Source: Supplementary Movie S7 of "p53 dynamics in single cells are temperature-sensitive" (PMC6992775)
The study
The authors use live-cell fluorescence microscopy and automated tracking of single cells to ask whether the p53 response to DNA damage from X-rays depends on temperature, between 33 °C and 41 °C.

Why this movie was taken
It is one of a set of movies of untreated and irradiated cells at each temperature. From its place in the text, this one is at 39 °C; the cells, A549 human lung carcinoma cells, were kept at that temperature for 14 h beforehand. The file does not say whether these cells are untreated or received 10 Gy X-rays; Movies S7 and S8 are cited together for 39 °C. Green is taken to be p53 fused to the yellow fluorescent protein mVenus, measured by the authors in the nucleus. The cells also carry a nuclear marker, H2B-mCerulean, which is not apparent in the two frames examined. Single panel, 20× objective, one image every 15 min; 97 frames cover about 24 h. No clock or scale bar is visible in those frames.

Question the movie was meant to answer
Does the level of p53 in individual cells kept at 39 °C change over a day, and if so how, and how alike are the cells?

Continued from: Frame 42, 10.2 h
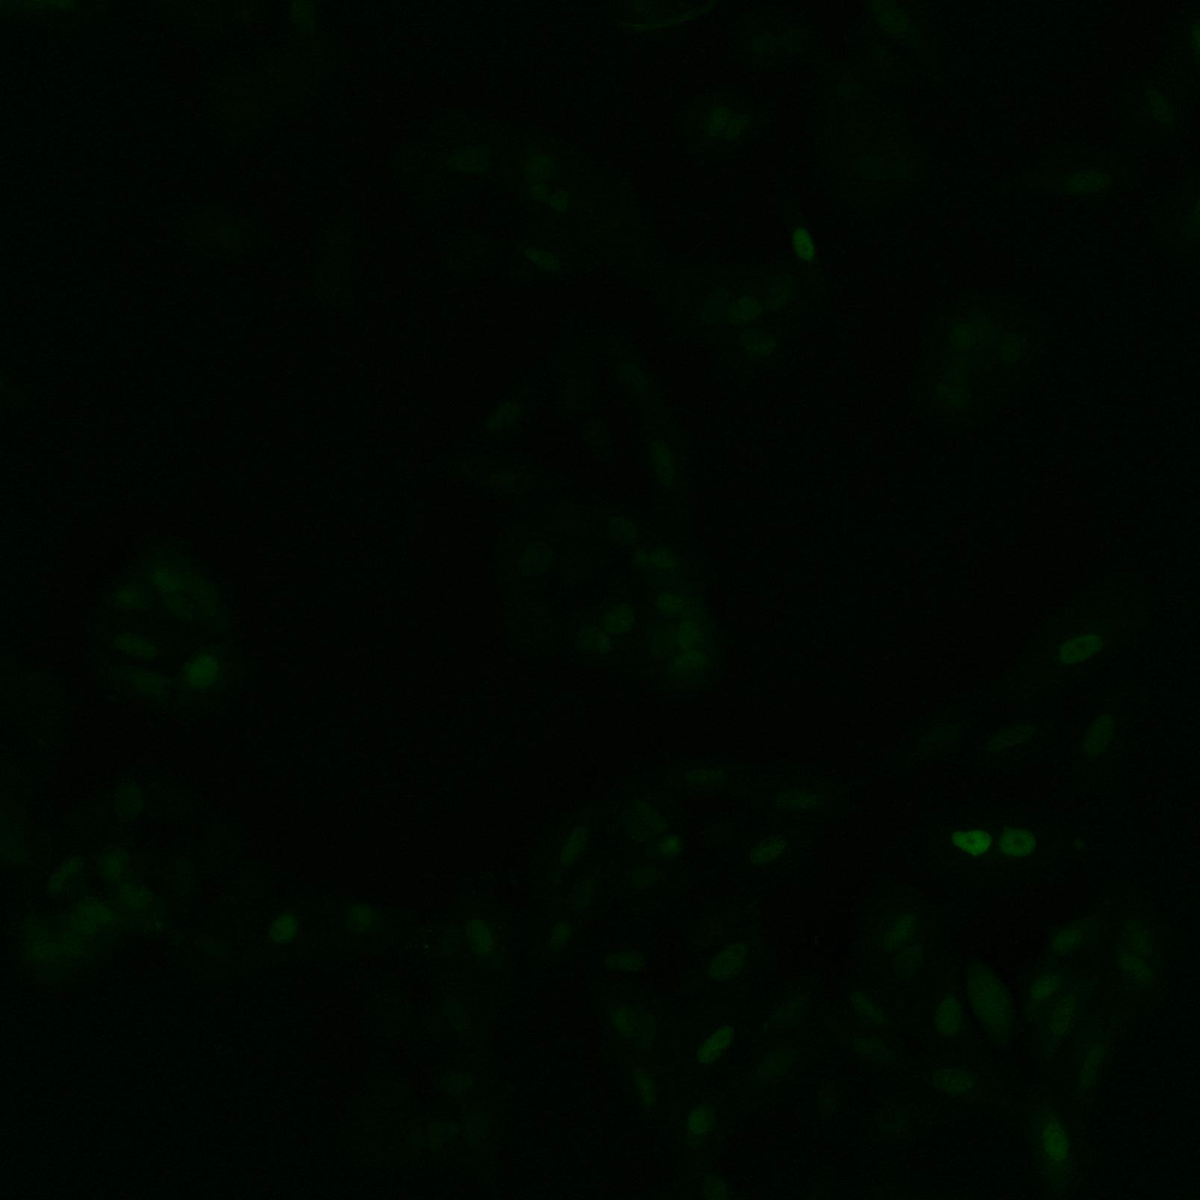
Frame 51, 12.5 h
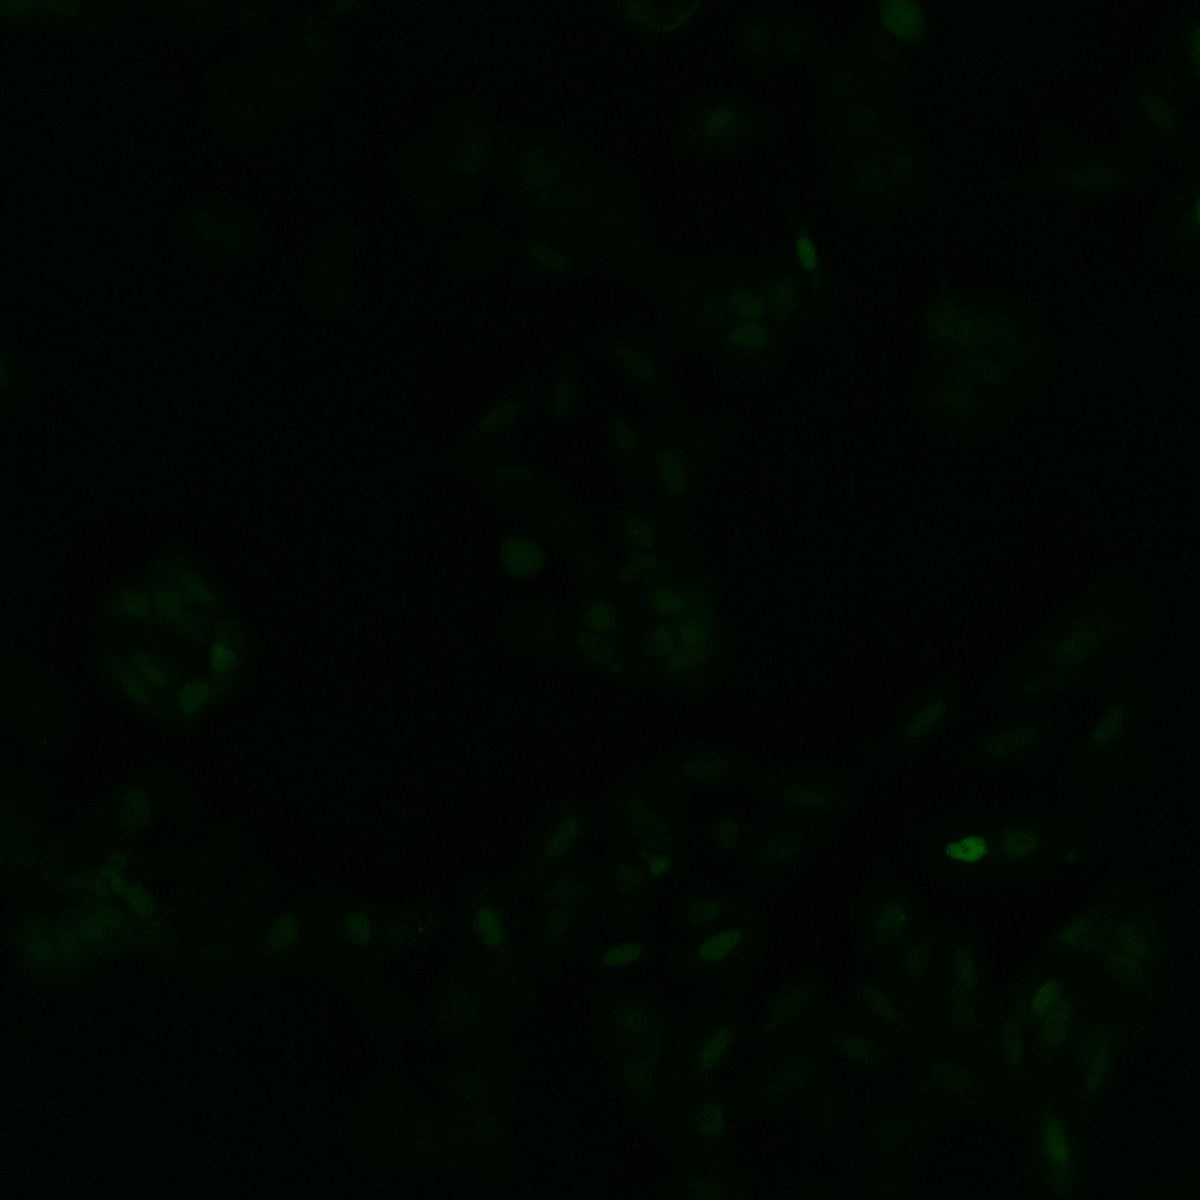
The adjoining pair stops behaving alike, showing that p53 is controlled separately even in close neighbours. One nucleus goes on gaining p53-mVenus, by about a quarter between 10.2 and 12.0 h, while the other fades gradually from about 11.0 h and has lost about half by 12.5 h. This weakens the binucleate reading, since nuclei sharing one cytoplasm would draw on the same newly made p53. Separate cells, perhaps sisters, fit better: MDM2 has probably regained control in one, while damage signalling or weak degradation persists in the other.

The solitary nucleus above them ends its third pulse, reaching its low by about 11.8 h as in the two earlier cycles, and the crowd-top nucleus falls again by 11.5 to 12 h. Meanwhile two nuclei in the lower crowd gain p53 modestly by 12.0 to 12.5 h, so the pulses are not shared.

Division continues. The enlarged cell rounds further at 10.5 h and shows two separate bodies at 10.8 h, confirming mitosis. The fourth island cell, which had kept a compact, p53-positive nucleus while its relatives divided, rounds by 10.8 h, cleaves at 11.0 h and has two daughters by 11.2 h. A cell in the central cluster is newly round at 12.5 h.

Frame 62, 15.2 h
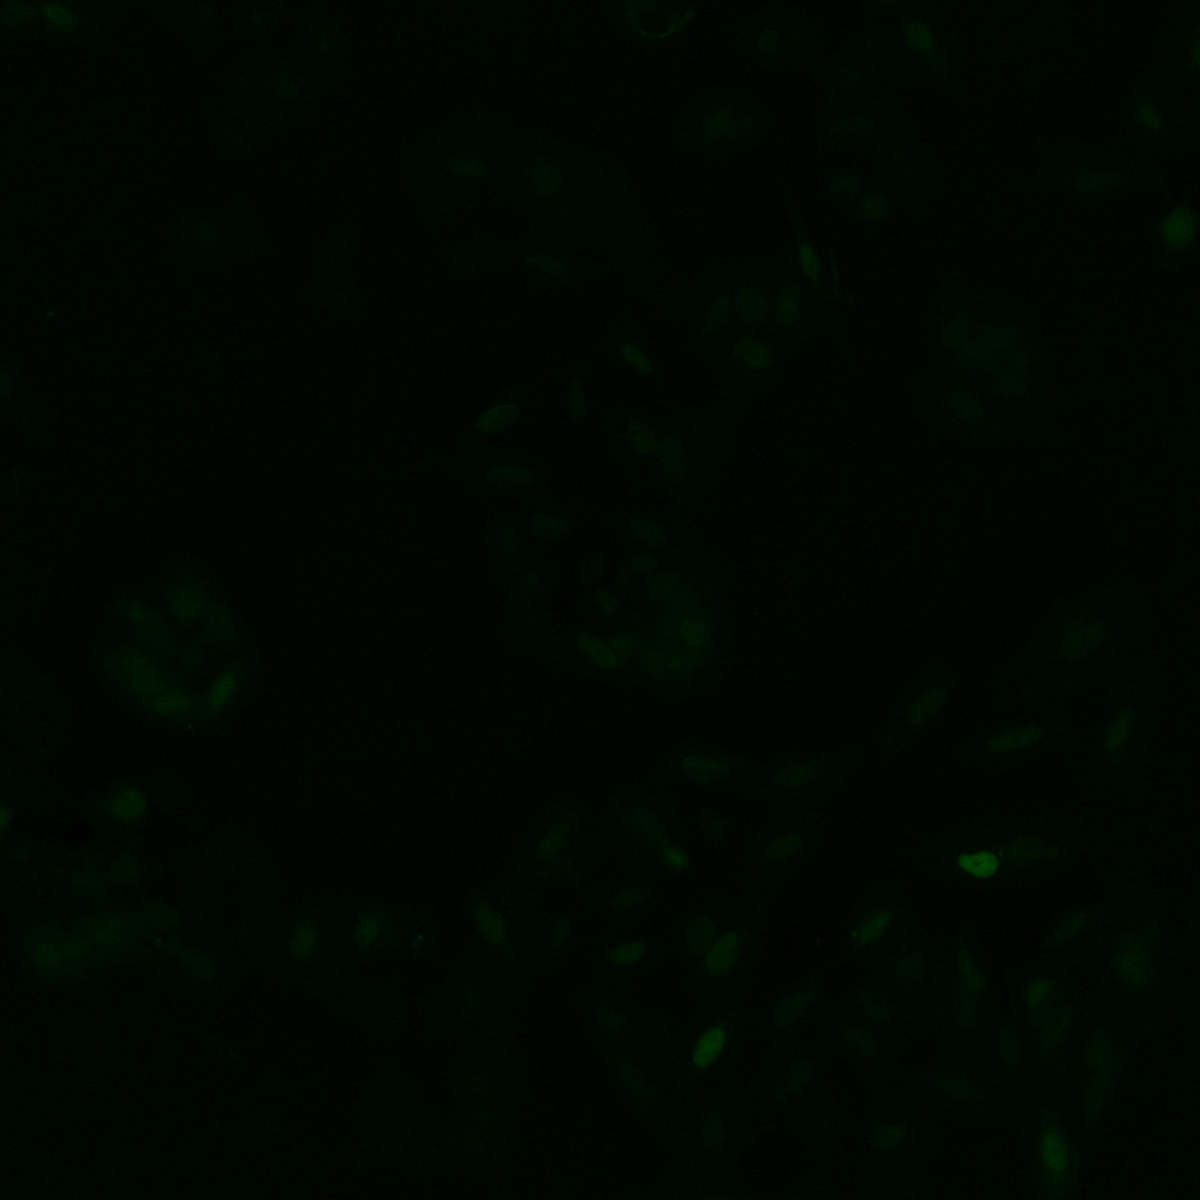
Division and p53 accumulation continue in different cells. In the central cluster, three cells divide in quick succession: the one newly round at 12.5 h has split by 13.0 h, when its neighbour has rounded; that one has split by 13.5 h as a third rounds, and the third has split by 14.0 h. Their closeness suggests shared ancestry. Near the upper edge, a round cell gives two nuclei by 13.0 h, and another, round at 14.8 h, has two by 15.2 h. Mitotic entry is still frequent at 15 h, further favouring untreated cells.

The adjoining pair has fully diverged: one nucleus becomes barely visible by about 13.5 h, while the other dips by about a quarter by 14.5 h but stays bright, compact and undivided, with p53-mVenus high for roughly 11 h. Persistent damage signalling or weak MDM2 control could sustain this, probably with arrest; it shows no fragmentation that would indicate apoptosis. The narrow upper nucleus, high since about 4 h, loses nearly half its p53 by 14.5 h, so even a long accumulation can be reversed.

Pulsing goes on elsewhere. The solitary nucleus peaks a fourth time at 13.5 to 14 h and is low again near 15.2 h; the crowd-top nucleus peaks at about 14 h. An oval nucleus low in the crowd, moderately bright at 10 h and dim at 12.2 h, reaches a higher peak near 15 h.

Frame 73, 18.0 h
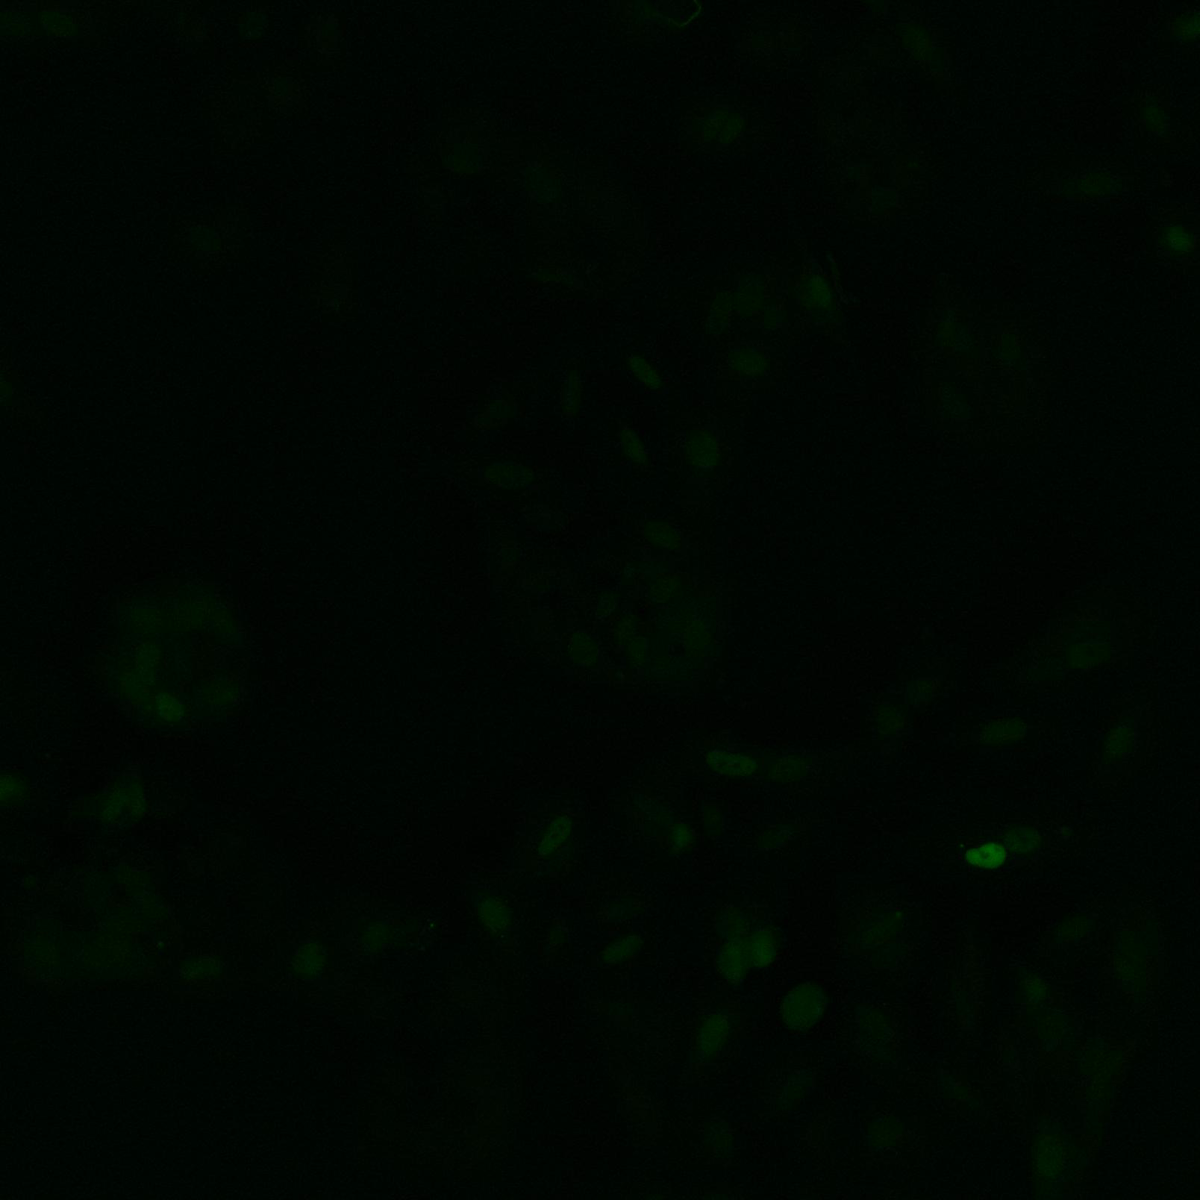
Cells keep entering mitosis as late as 18 h, and p53 still changes in single nuclei. Near the upper edge of the lower crowd, one cell swells by 17.0 h, shows two round daughters at 17.5 h and flattens and dims by 18.0 h, so it finishes division and respreads within about an hour. Within the crowd, another swells by 16.5 h, stays round through 17.5 h and cleaves into two by 17.8 h; at 18.0 h its two bright daughters lie beside a dimmer nucleus that was there throughout, so the division looks bipolar. A further cell nearby is enlarged and rounding at 18.0 h. A central-cluster cell also divides, round at 15.8 h and split by 16.0 h.

The undivided member of the adjoining pair rebuilds strong p53-mVenus, now high for about 14 h, while its dim partner roughly doubles from its low by 17 to 18 h, probably renewed but modest accumulation. The oval nucleus low in the crowd loses more than half its p53 between 15.2 and 18.0 h, fitting restored MDM2-driven degradation. The solitary nucleus peaks a fifth time at about 17.0 h and fades again. Two more nuclei are rising: an indented one just below the central cluster roughly doubles from 15.5 h, and an elongated one at the crowd's left margin gains p53 from about 16.8 h. The phases remain separate.

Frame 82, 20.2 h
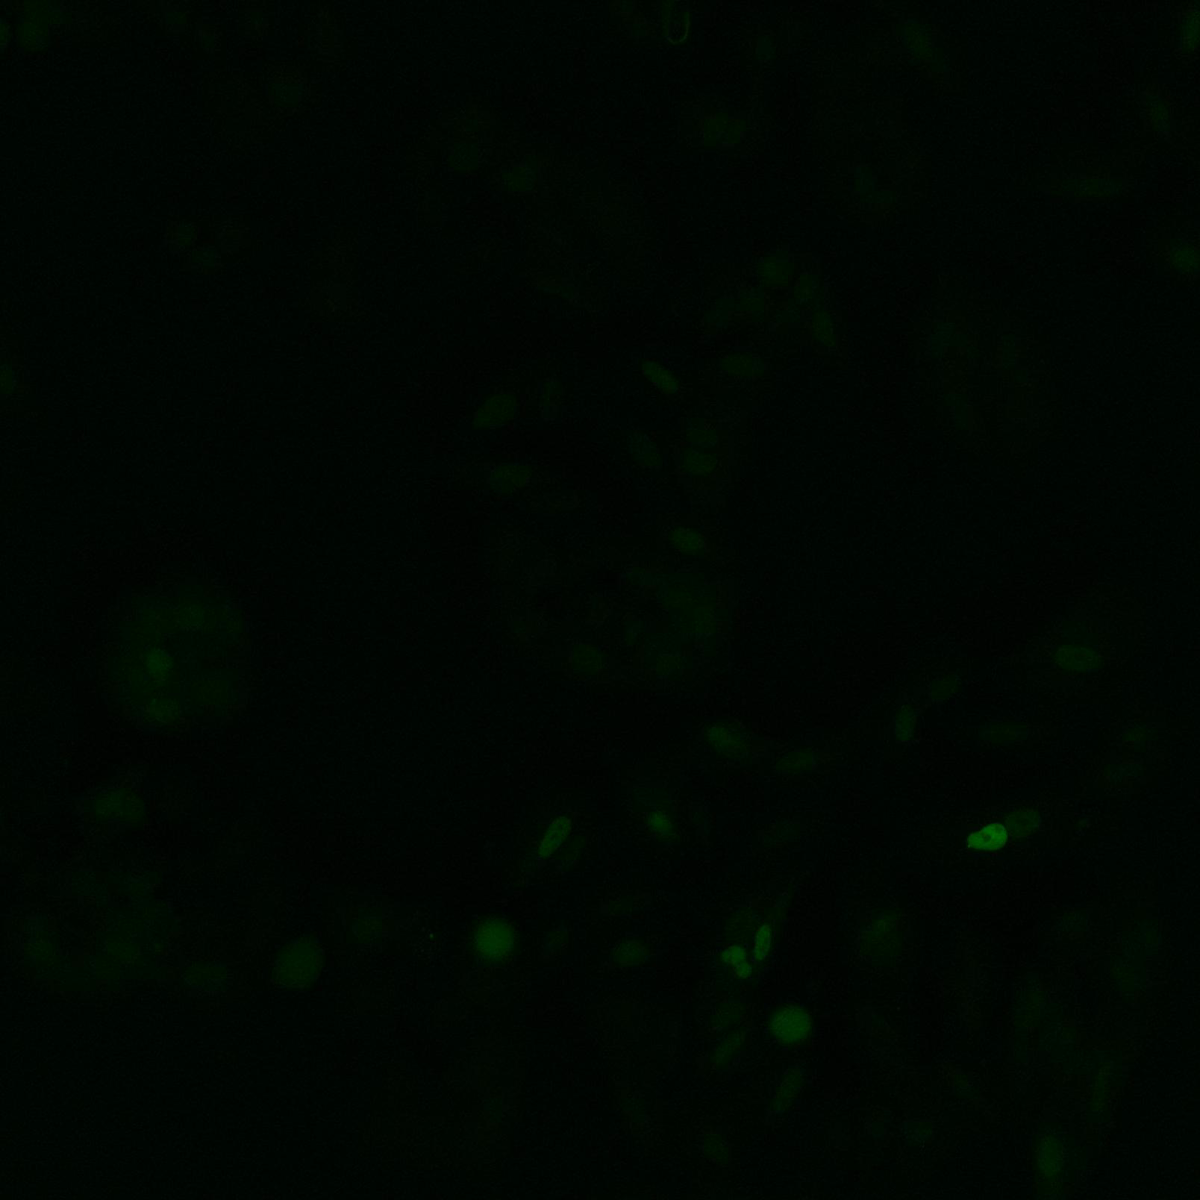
Mitosis is now uneven: some cells divide quickly while two stall. In the lower crowd, the oval cell whose p53 had just fallen swells by 18.5 h and has divided by 19.2 h, so its earlier pulses did not keep it from mitosis. One near the right edge rounds by 18.8 h and splits by 19.0 h. By contrast, the crowd cell already rounding at 18.0 h is still round over 2 h later, and another, round by 18.8 h at the crowd's left margin, has not divided by 20.2 h. The spindle assembly checkpoint is probably holding both while chromosomes remain poorly attached; heat, light exposure or these cells' own chromosome errors could contribute.

The two daughters of the 17.8 h division differ: one forms a single elongated nucleus, the other a cluster of small, unequal lobes. Because cleavage looked bipolar, uneven chromosome segregation into one daughter is the likelier fault, with nuclear envelopes closing around separate groups. p53-mVenus brightens in both from about 18.5 h and is highest near 20 h; nuclear re-import and compaction must account for part of this, and the normal-looking sister shares it, so missegregation is not required.

The persistent bright nucleus stays high and undivided, now for about 16 h, while its partner remains much dimmer. The elongated nucleus at the left margin keeps gaining p53, and the solitary nucleus passes through another low near 19 h.

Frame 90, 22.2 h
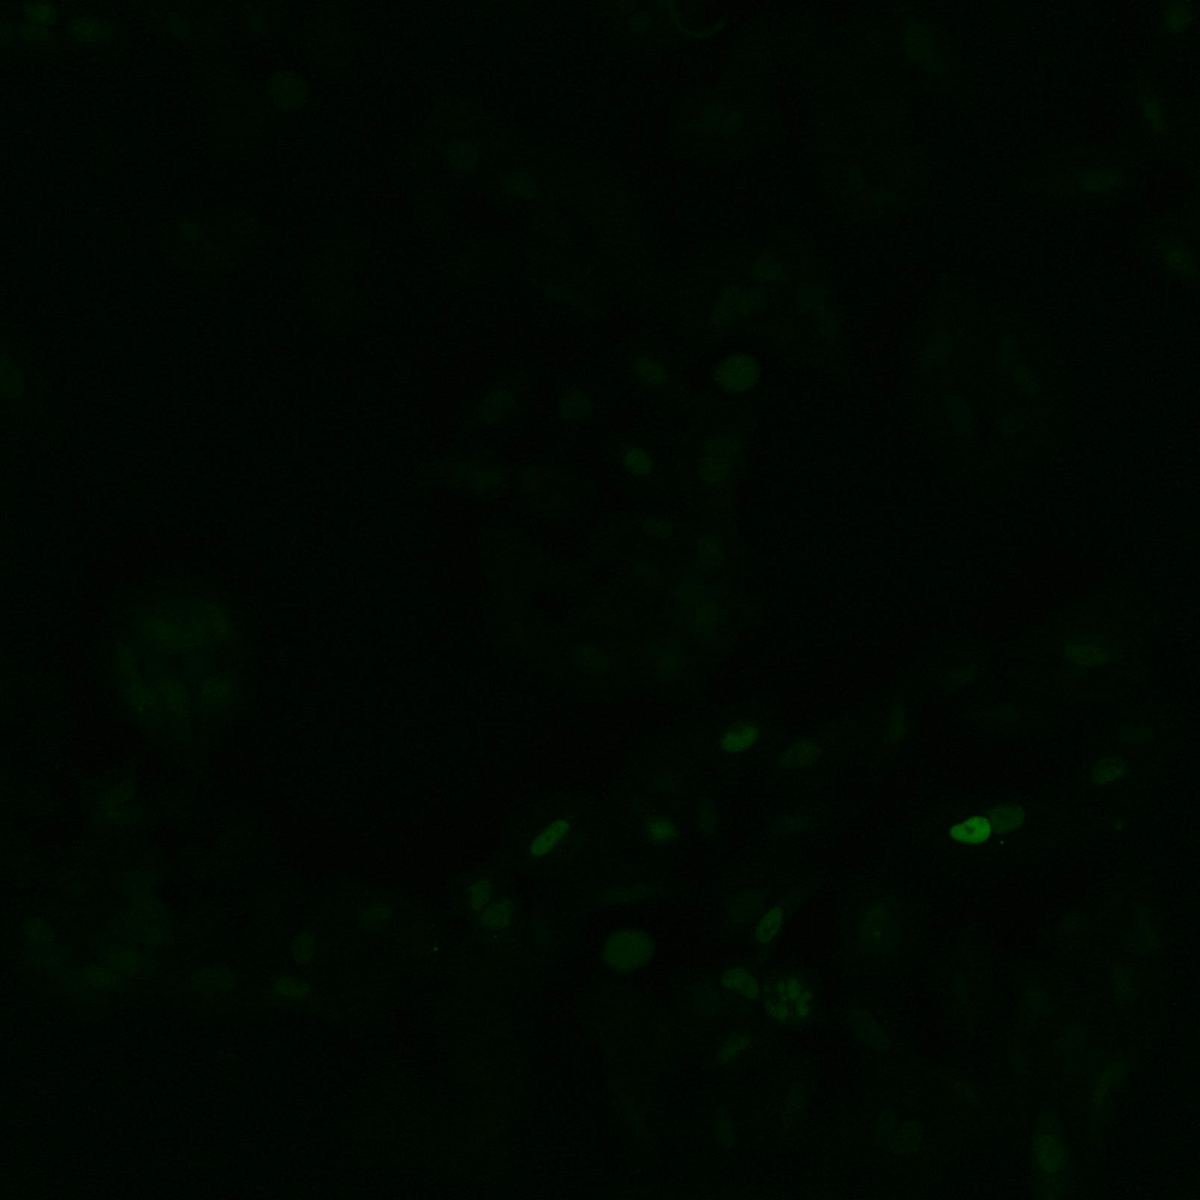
The two stalled mitoses now end differently: one cell divides, while the other produces a fragmented nucleus. The cell at the left margin, round since about 18.8 h, splits by 20.5 h into two daughters, unequal at first, that each form a single nucleus. The crowd cell, rounding since 18.0 h, stays round through 21.2 h, more than 3 h, changes into unequal bulging bodies at 21.5 h, and by 22.0 h holds a cluster of many small lobes. It probably tried to cleave with scattered chromosomes, then failed cytokinesis, with nuclear envelopes re-forming around separate groups. p53-mVenus concentrated in the lobes fits renewed nuclear import, but early apoptosis remains possible. The earlier lobed nucleus and its elongated sister have both dimmed, by roughly a third to a half since 20 h, so faulty division has not produced a lasting p53 rise there.

Elsewhere mitosis stays quick: a central-cluster cell rounds at 21.2 h and has split by 21.5 h, and two more cells are newly round at 22.2 h. The indented nucleus, blurred at 19.5 to 20.5 h, is brightest near 21.8 h, but it is also more compact, so its total p53 may be no higher than at 18.8 h. The solitary nucleus peaks a sixth time at about 21.5 h, its cycle still nearly 4 h long. The persistent bright nucleus remains high and undivided after about 18 h, beside its dim partner.

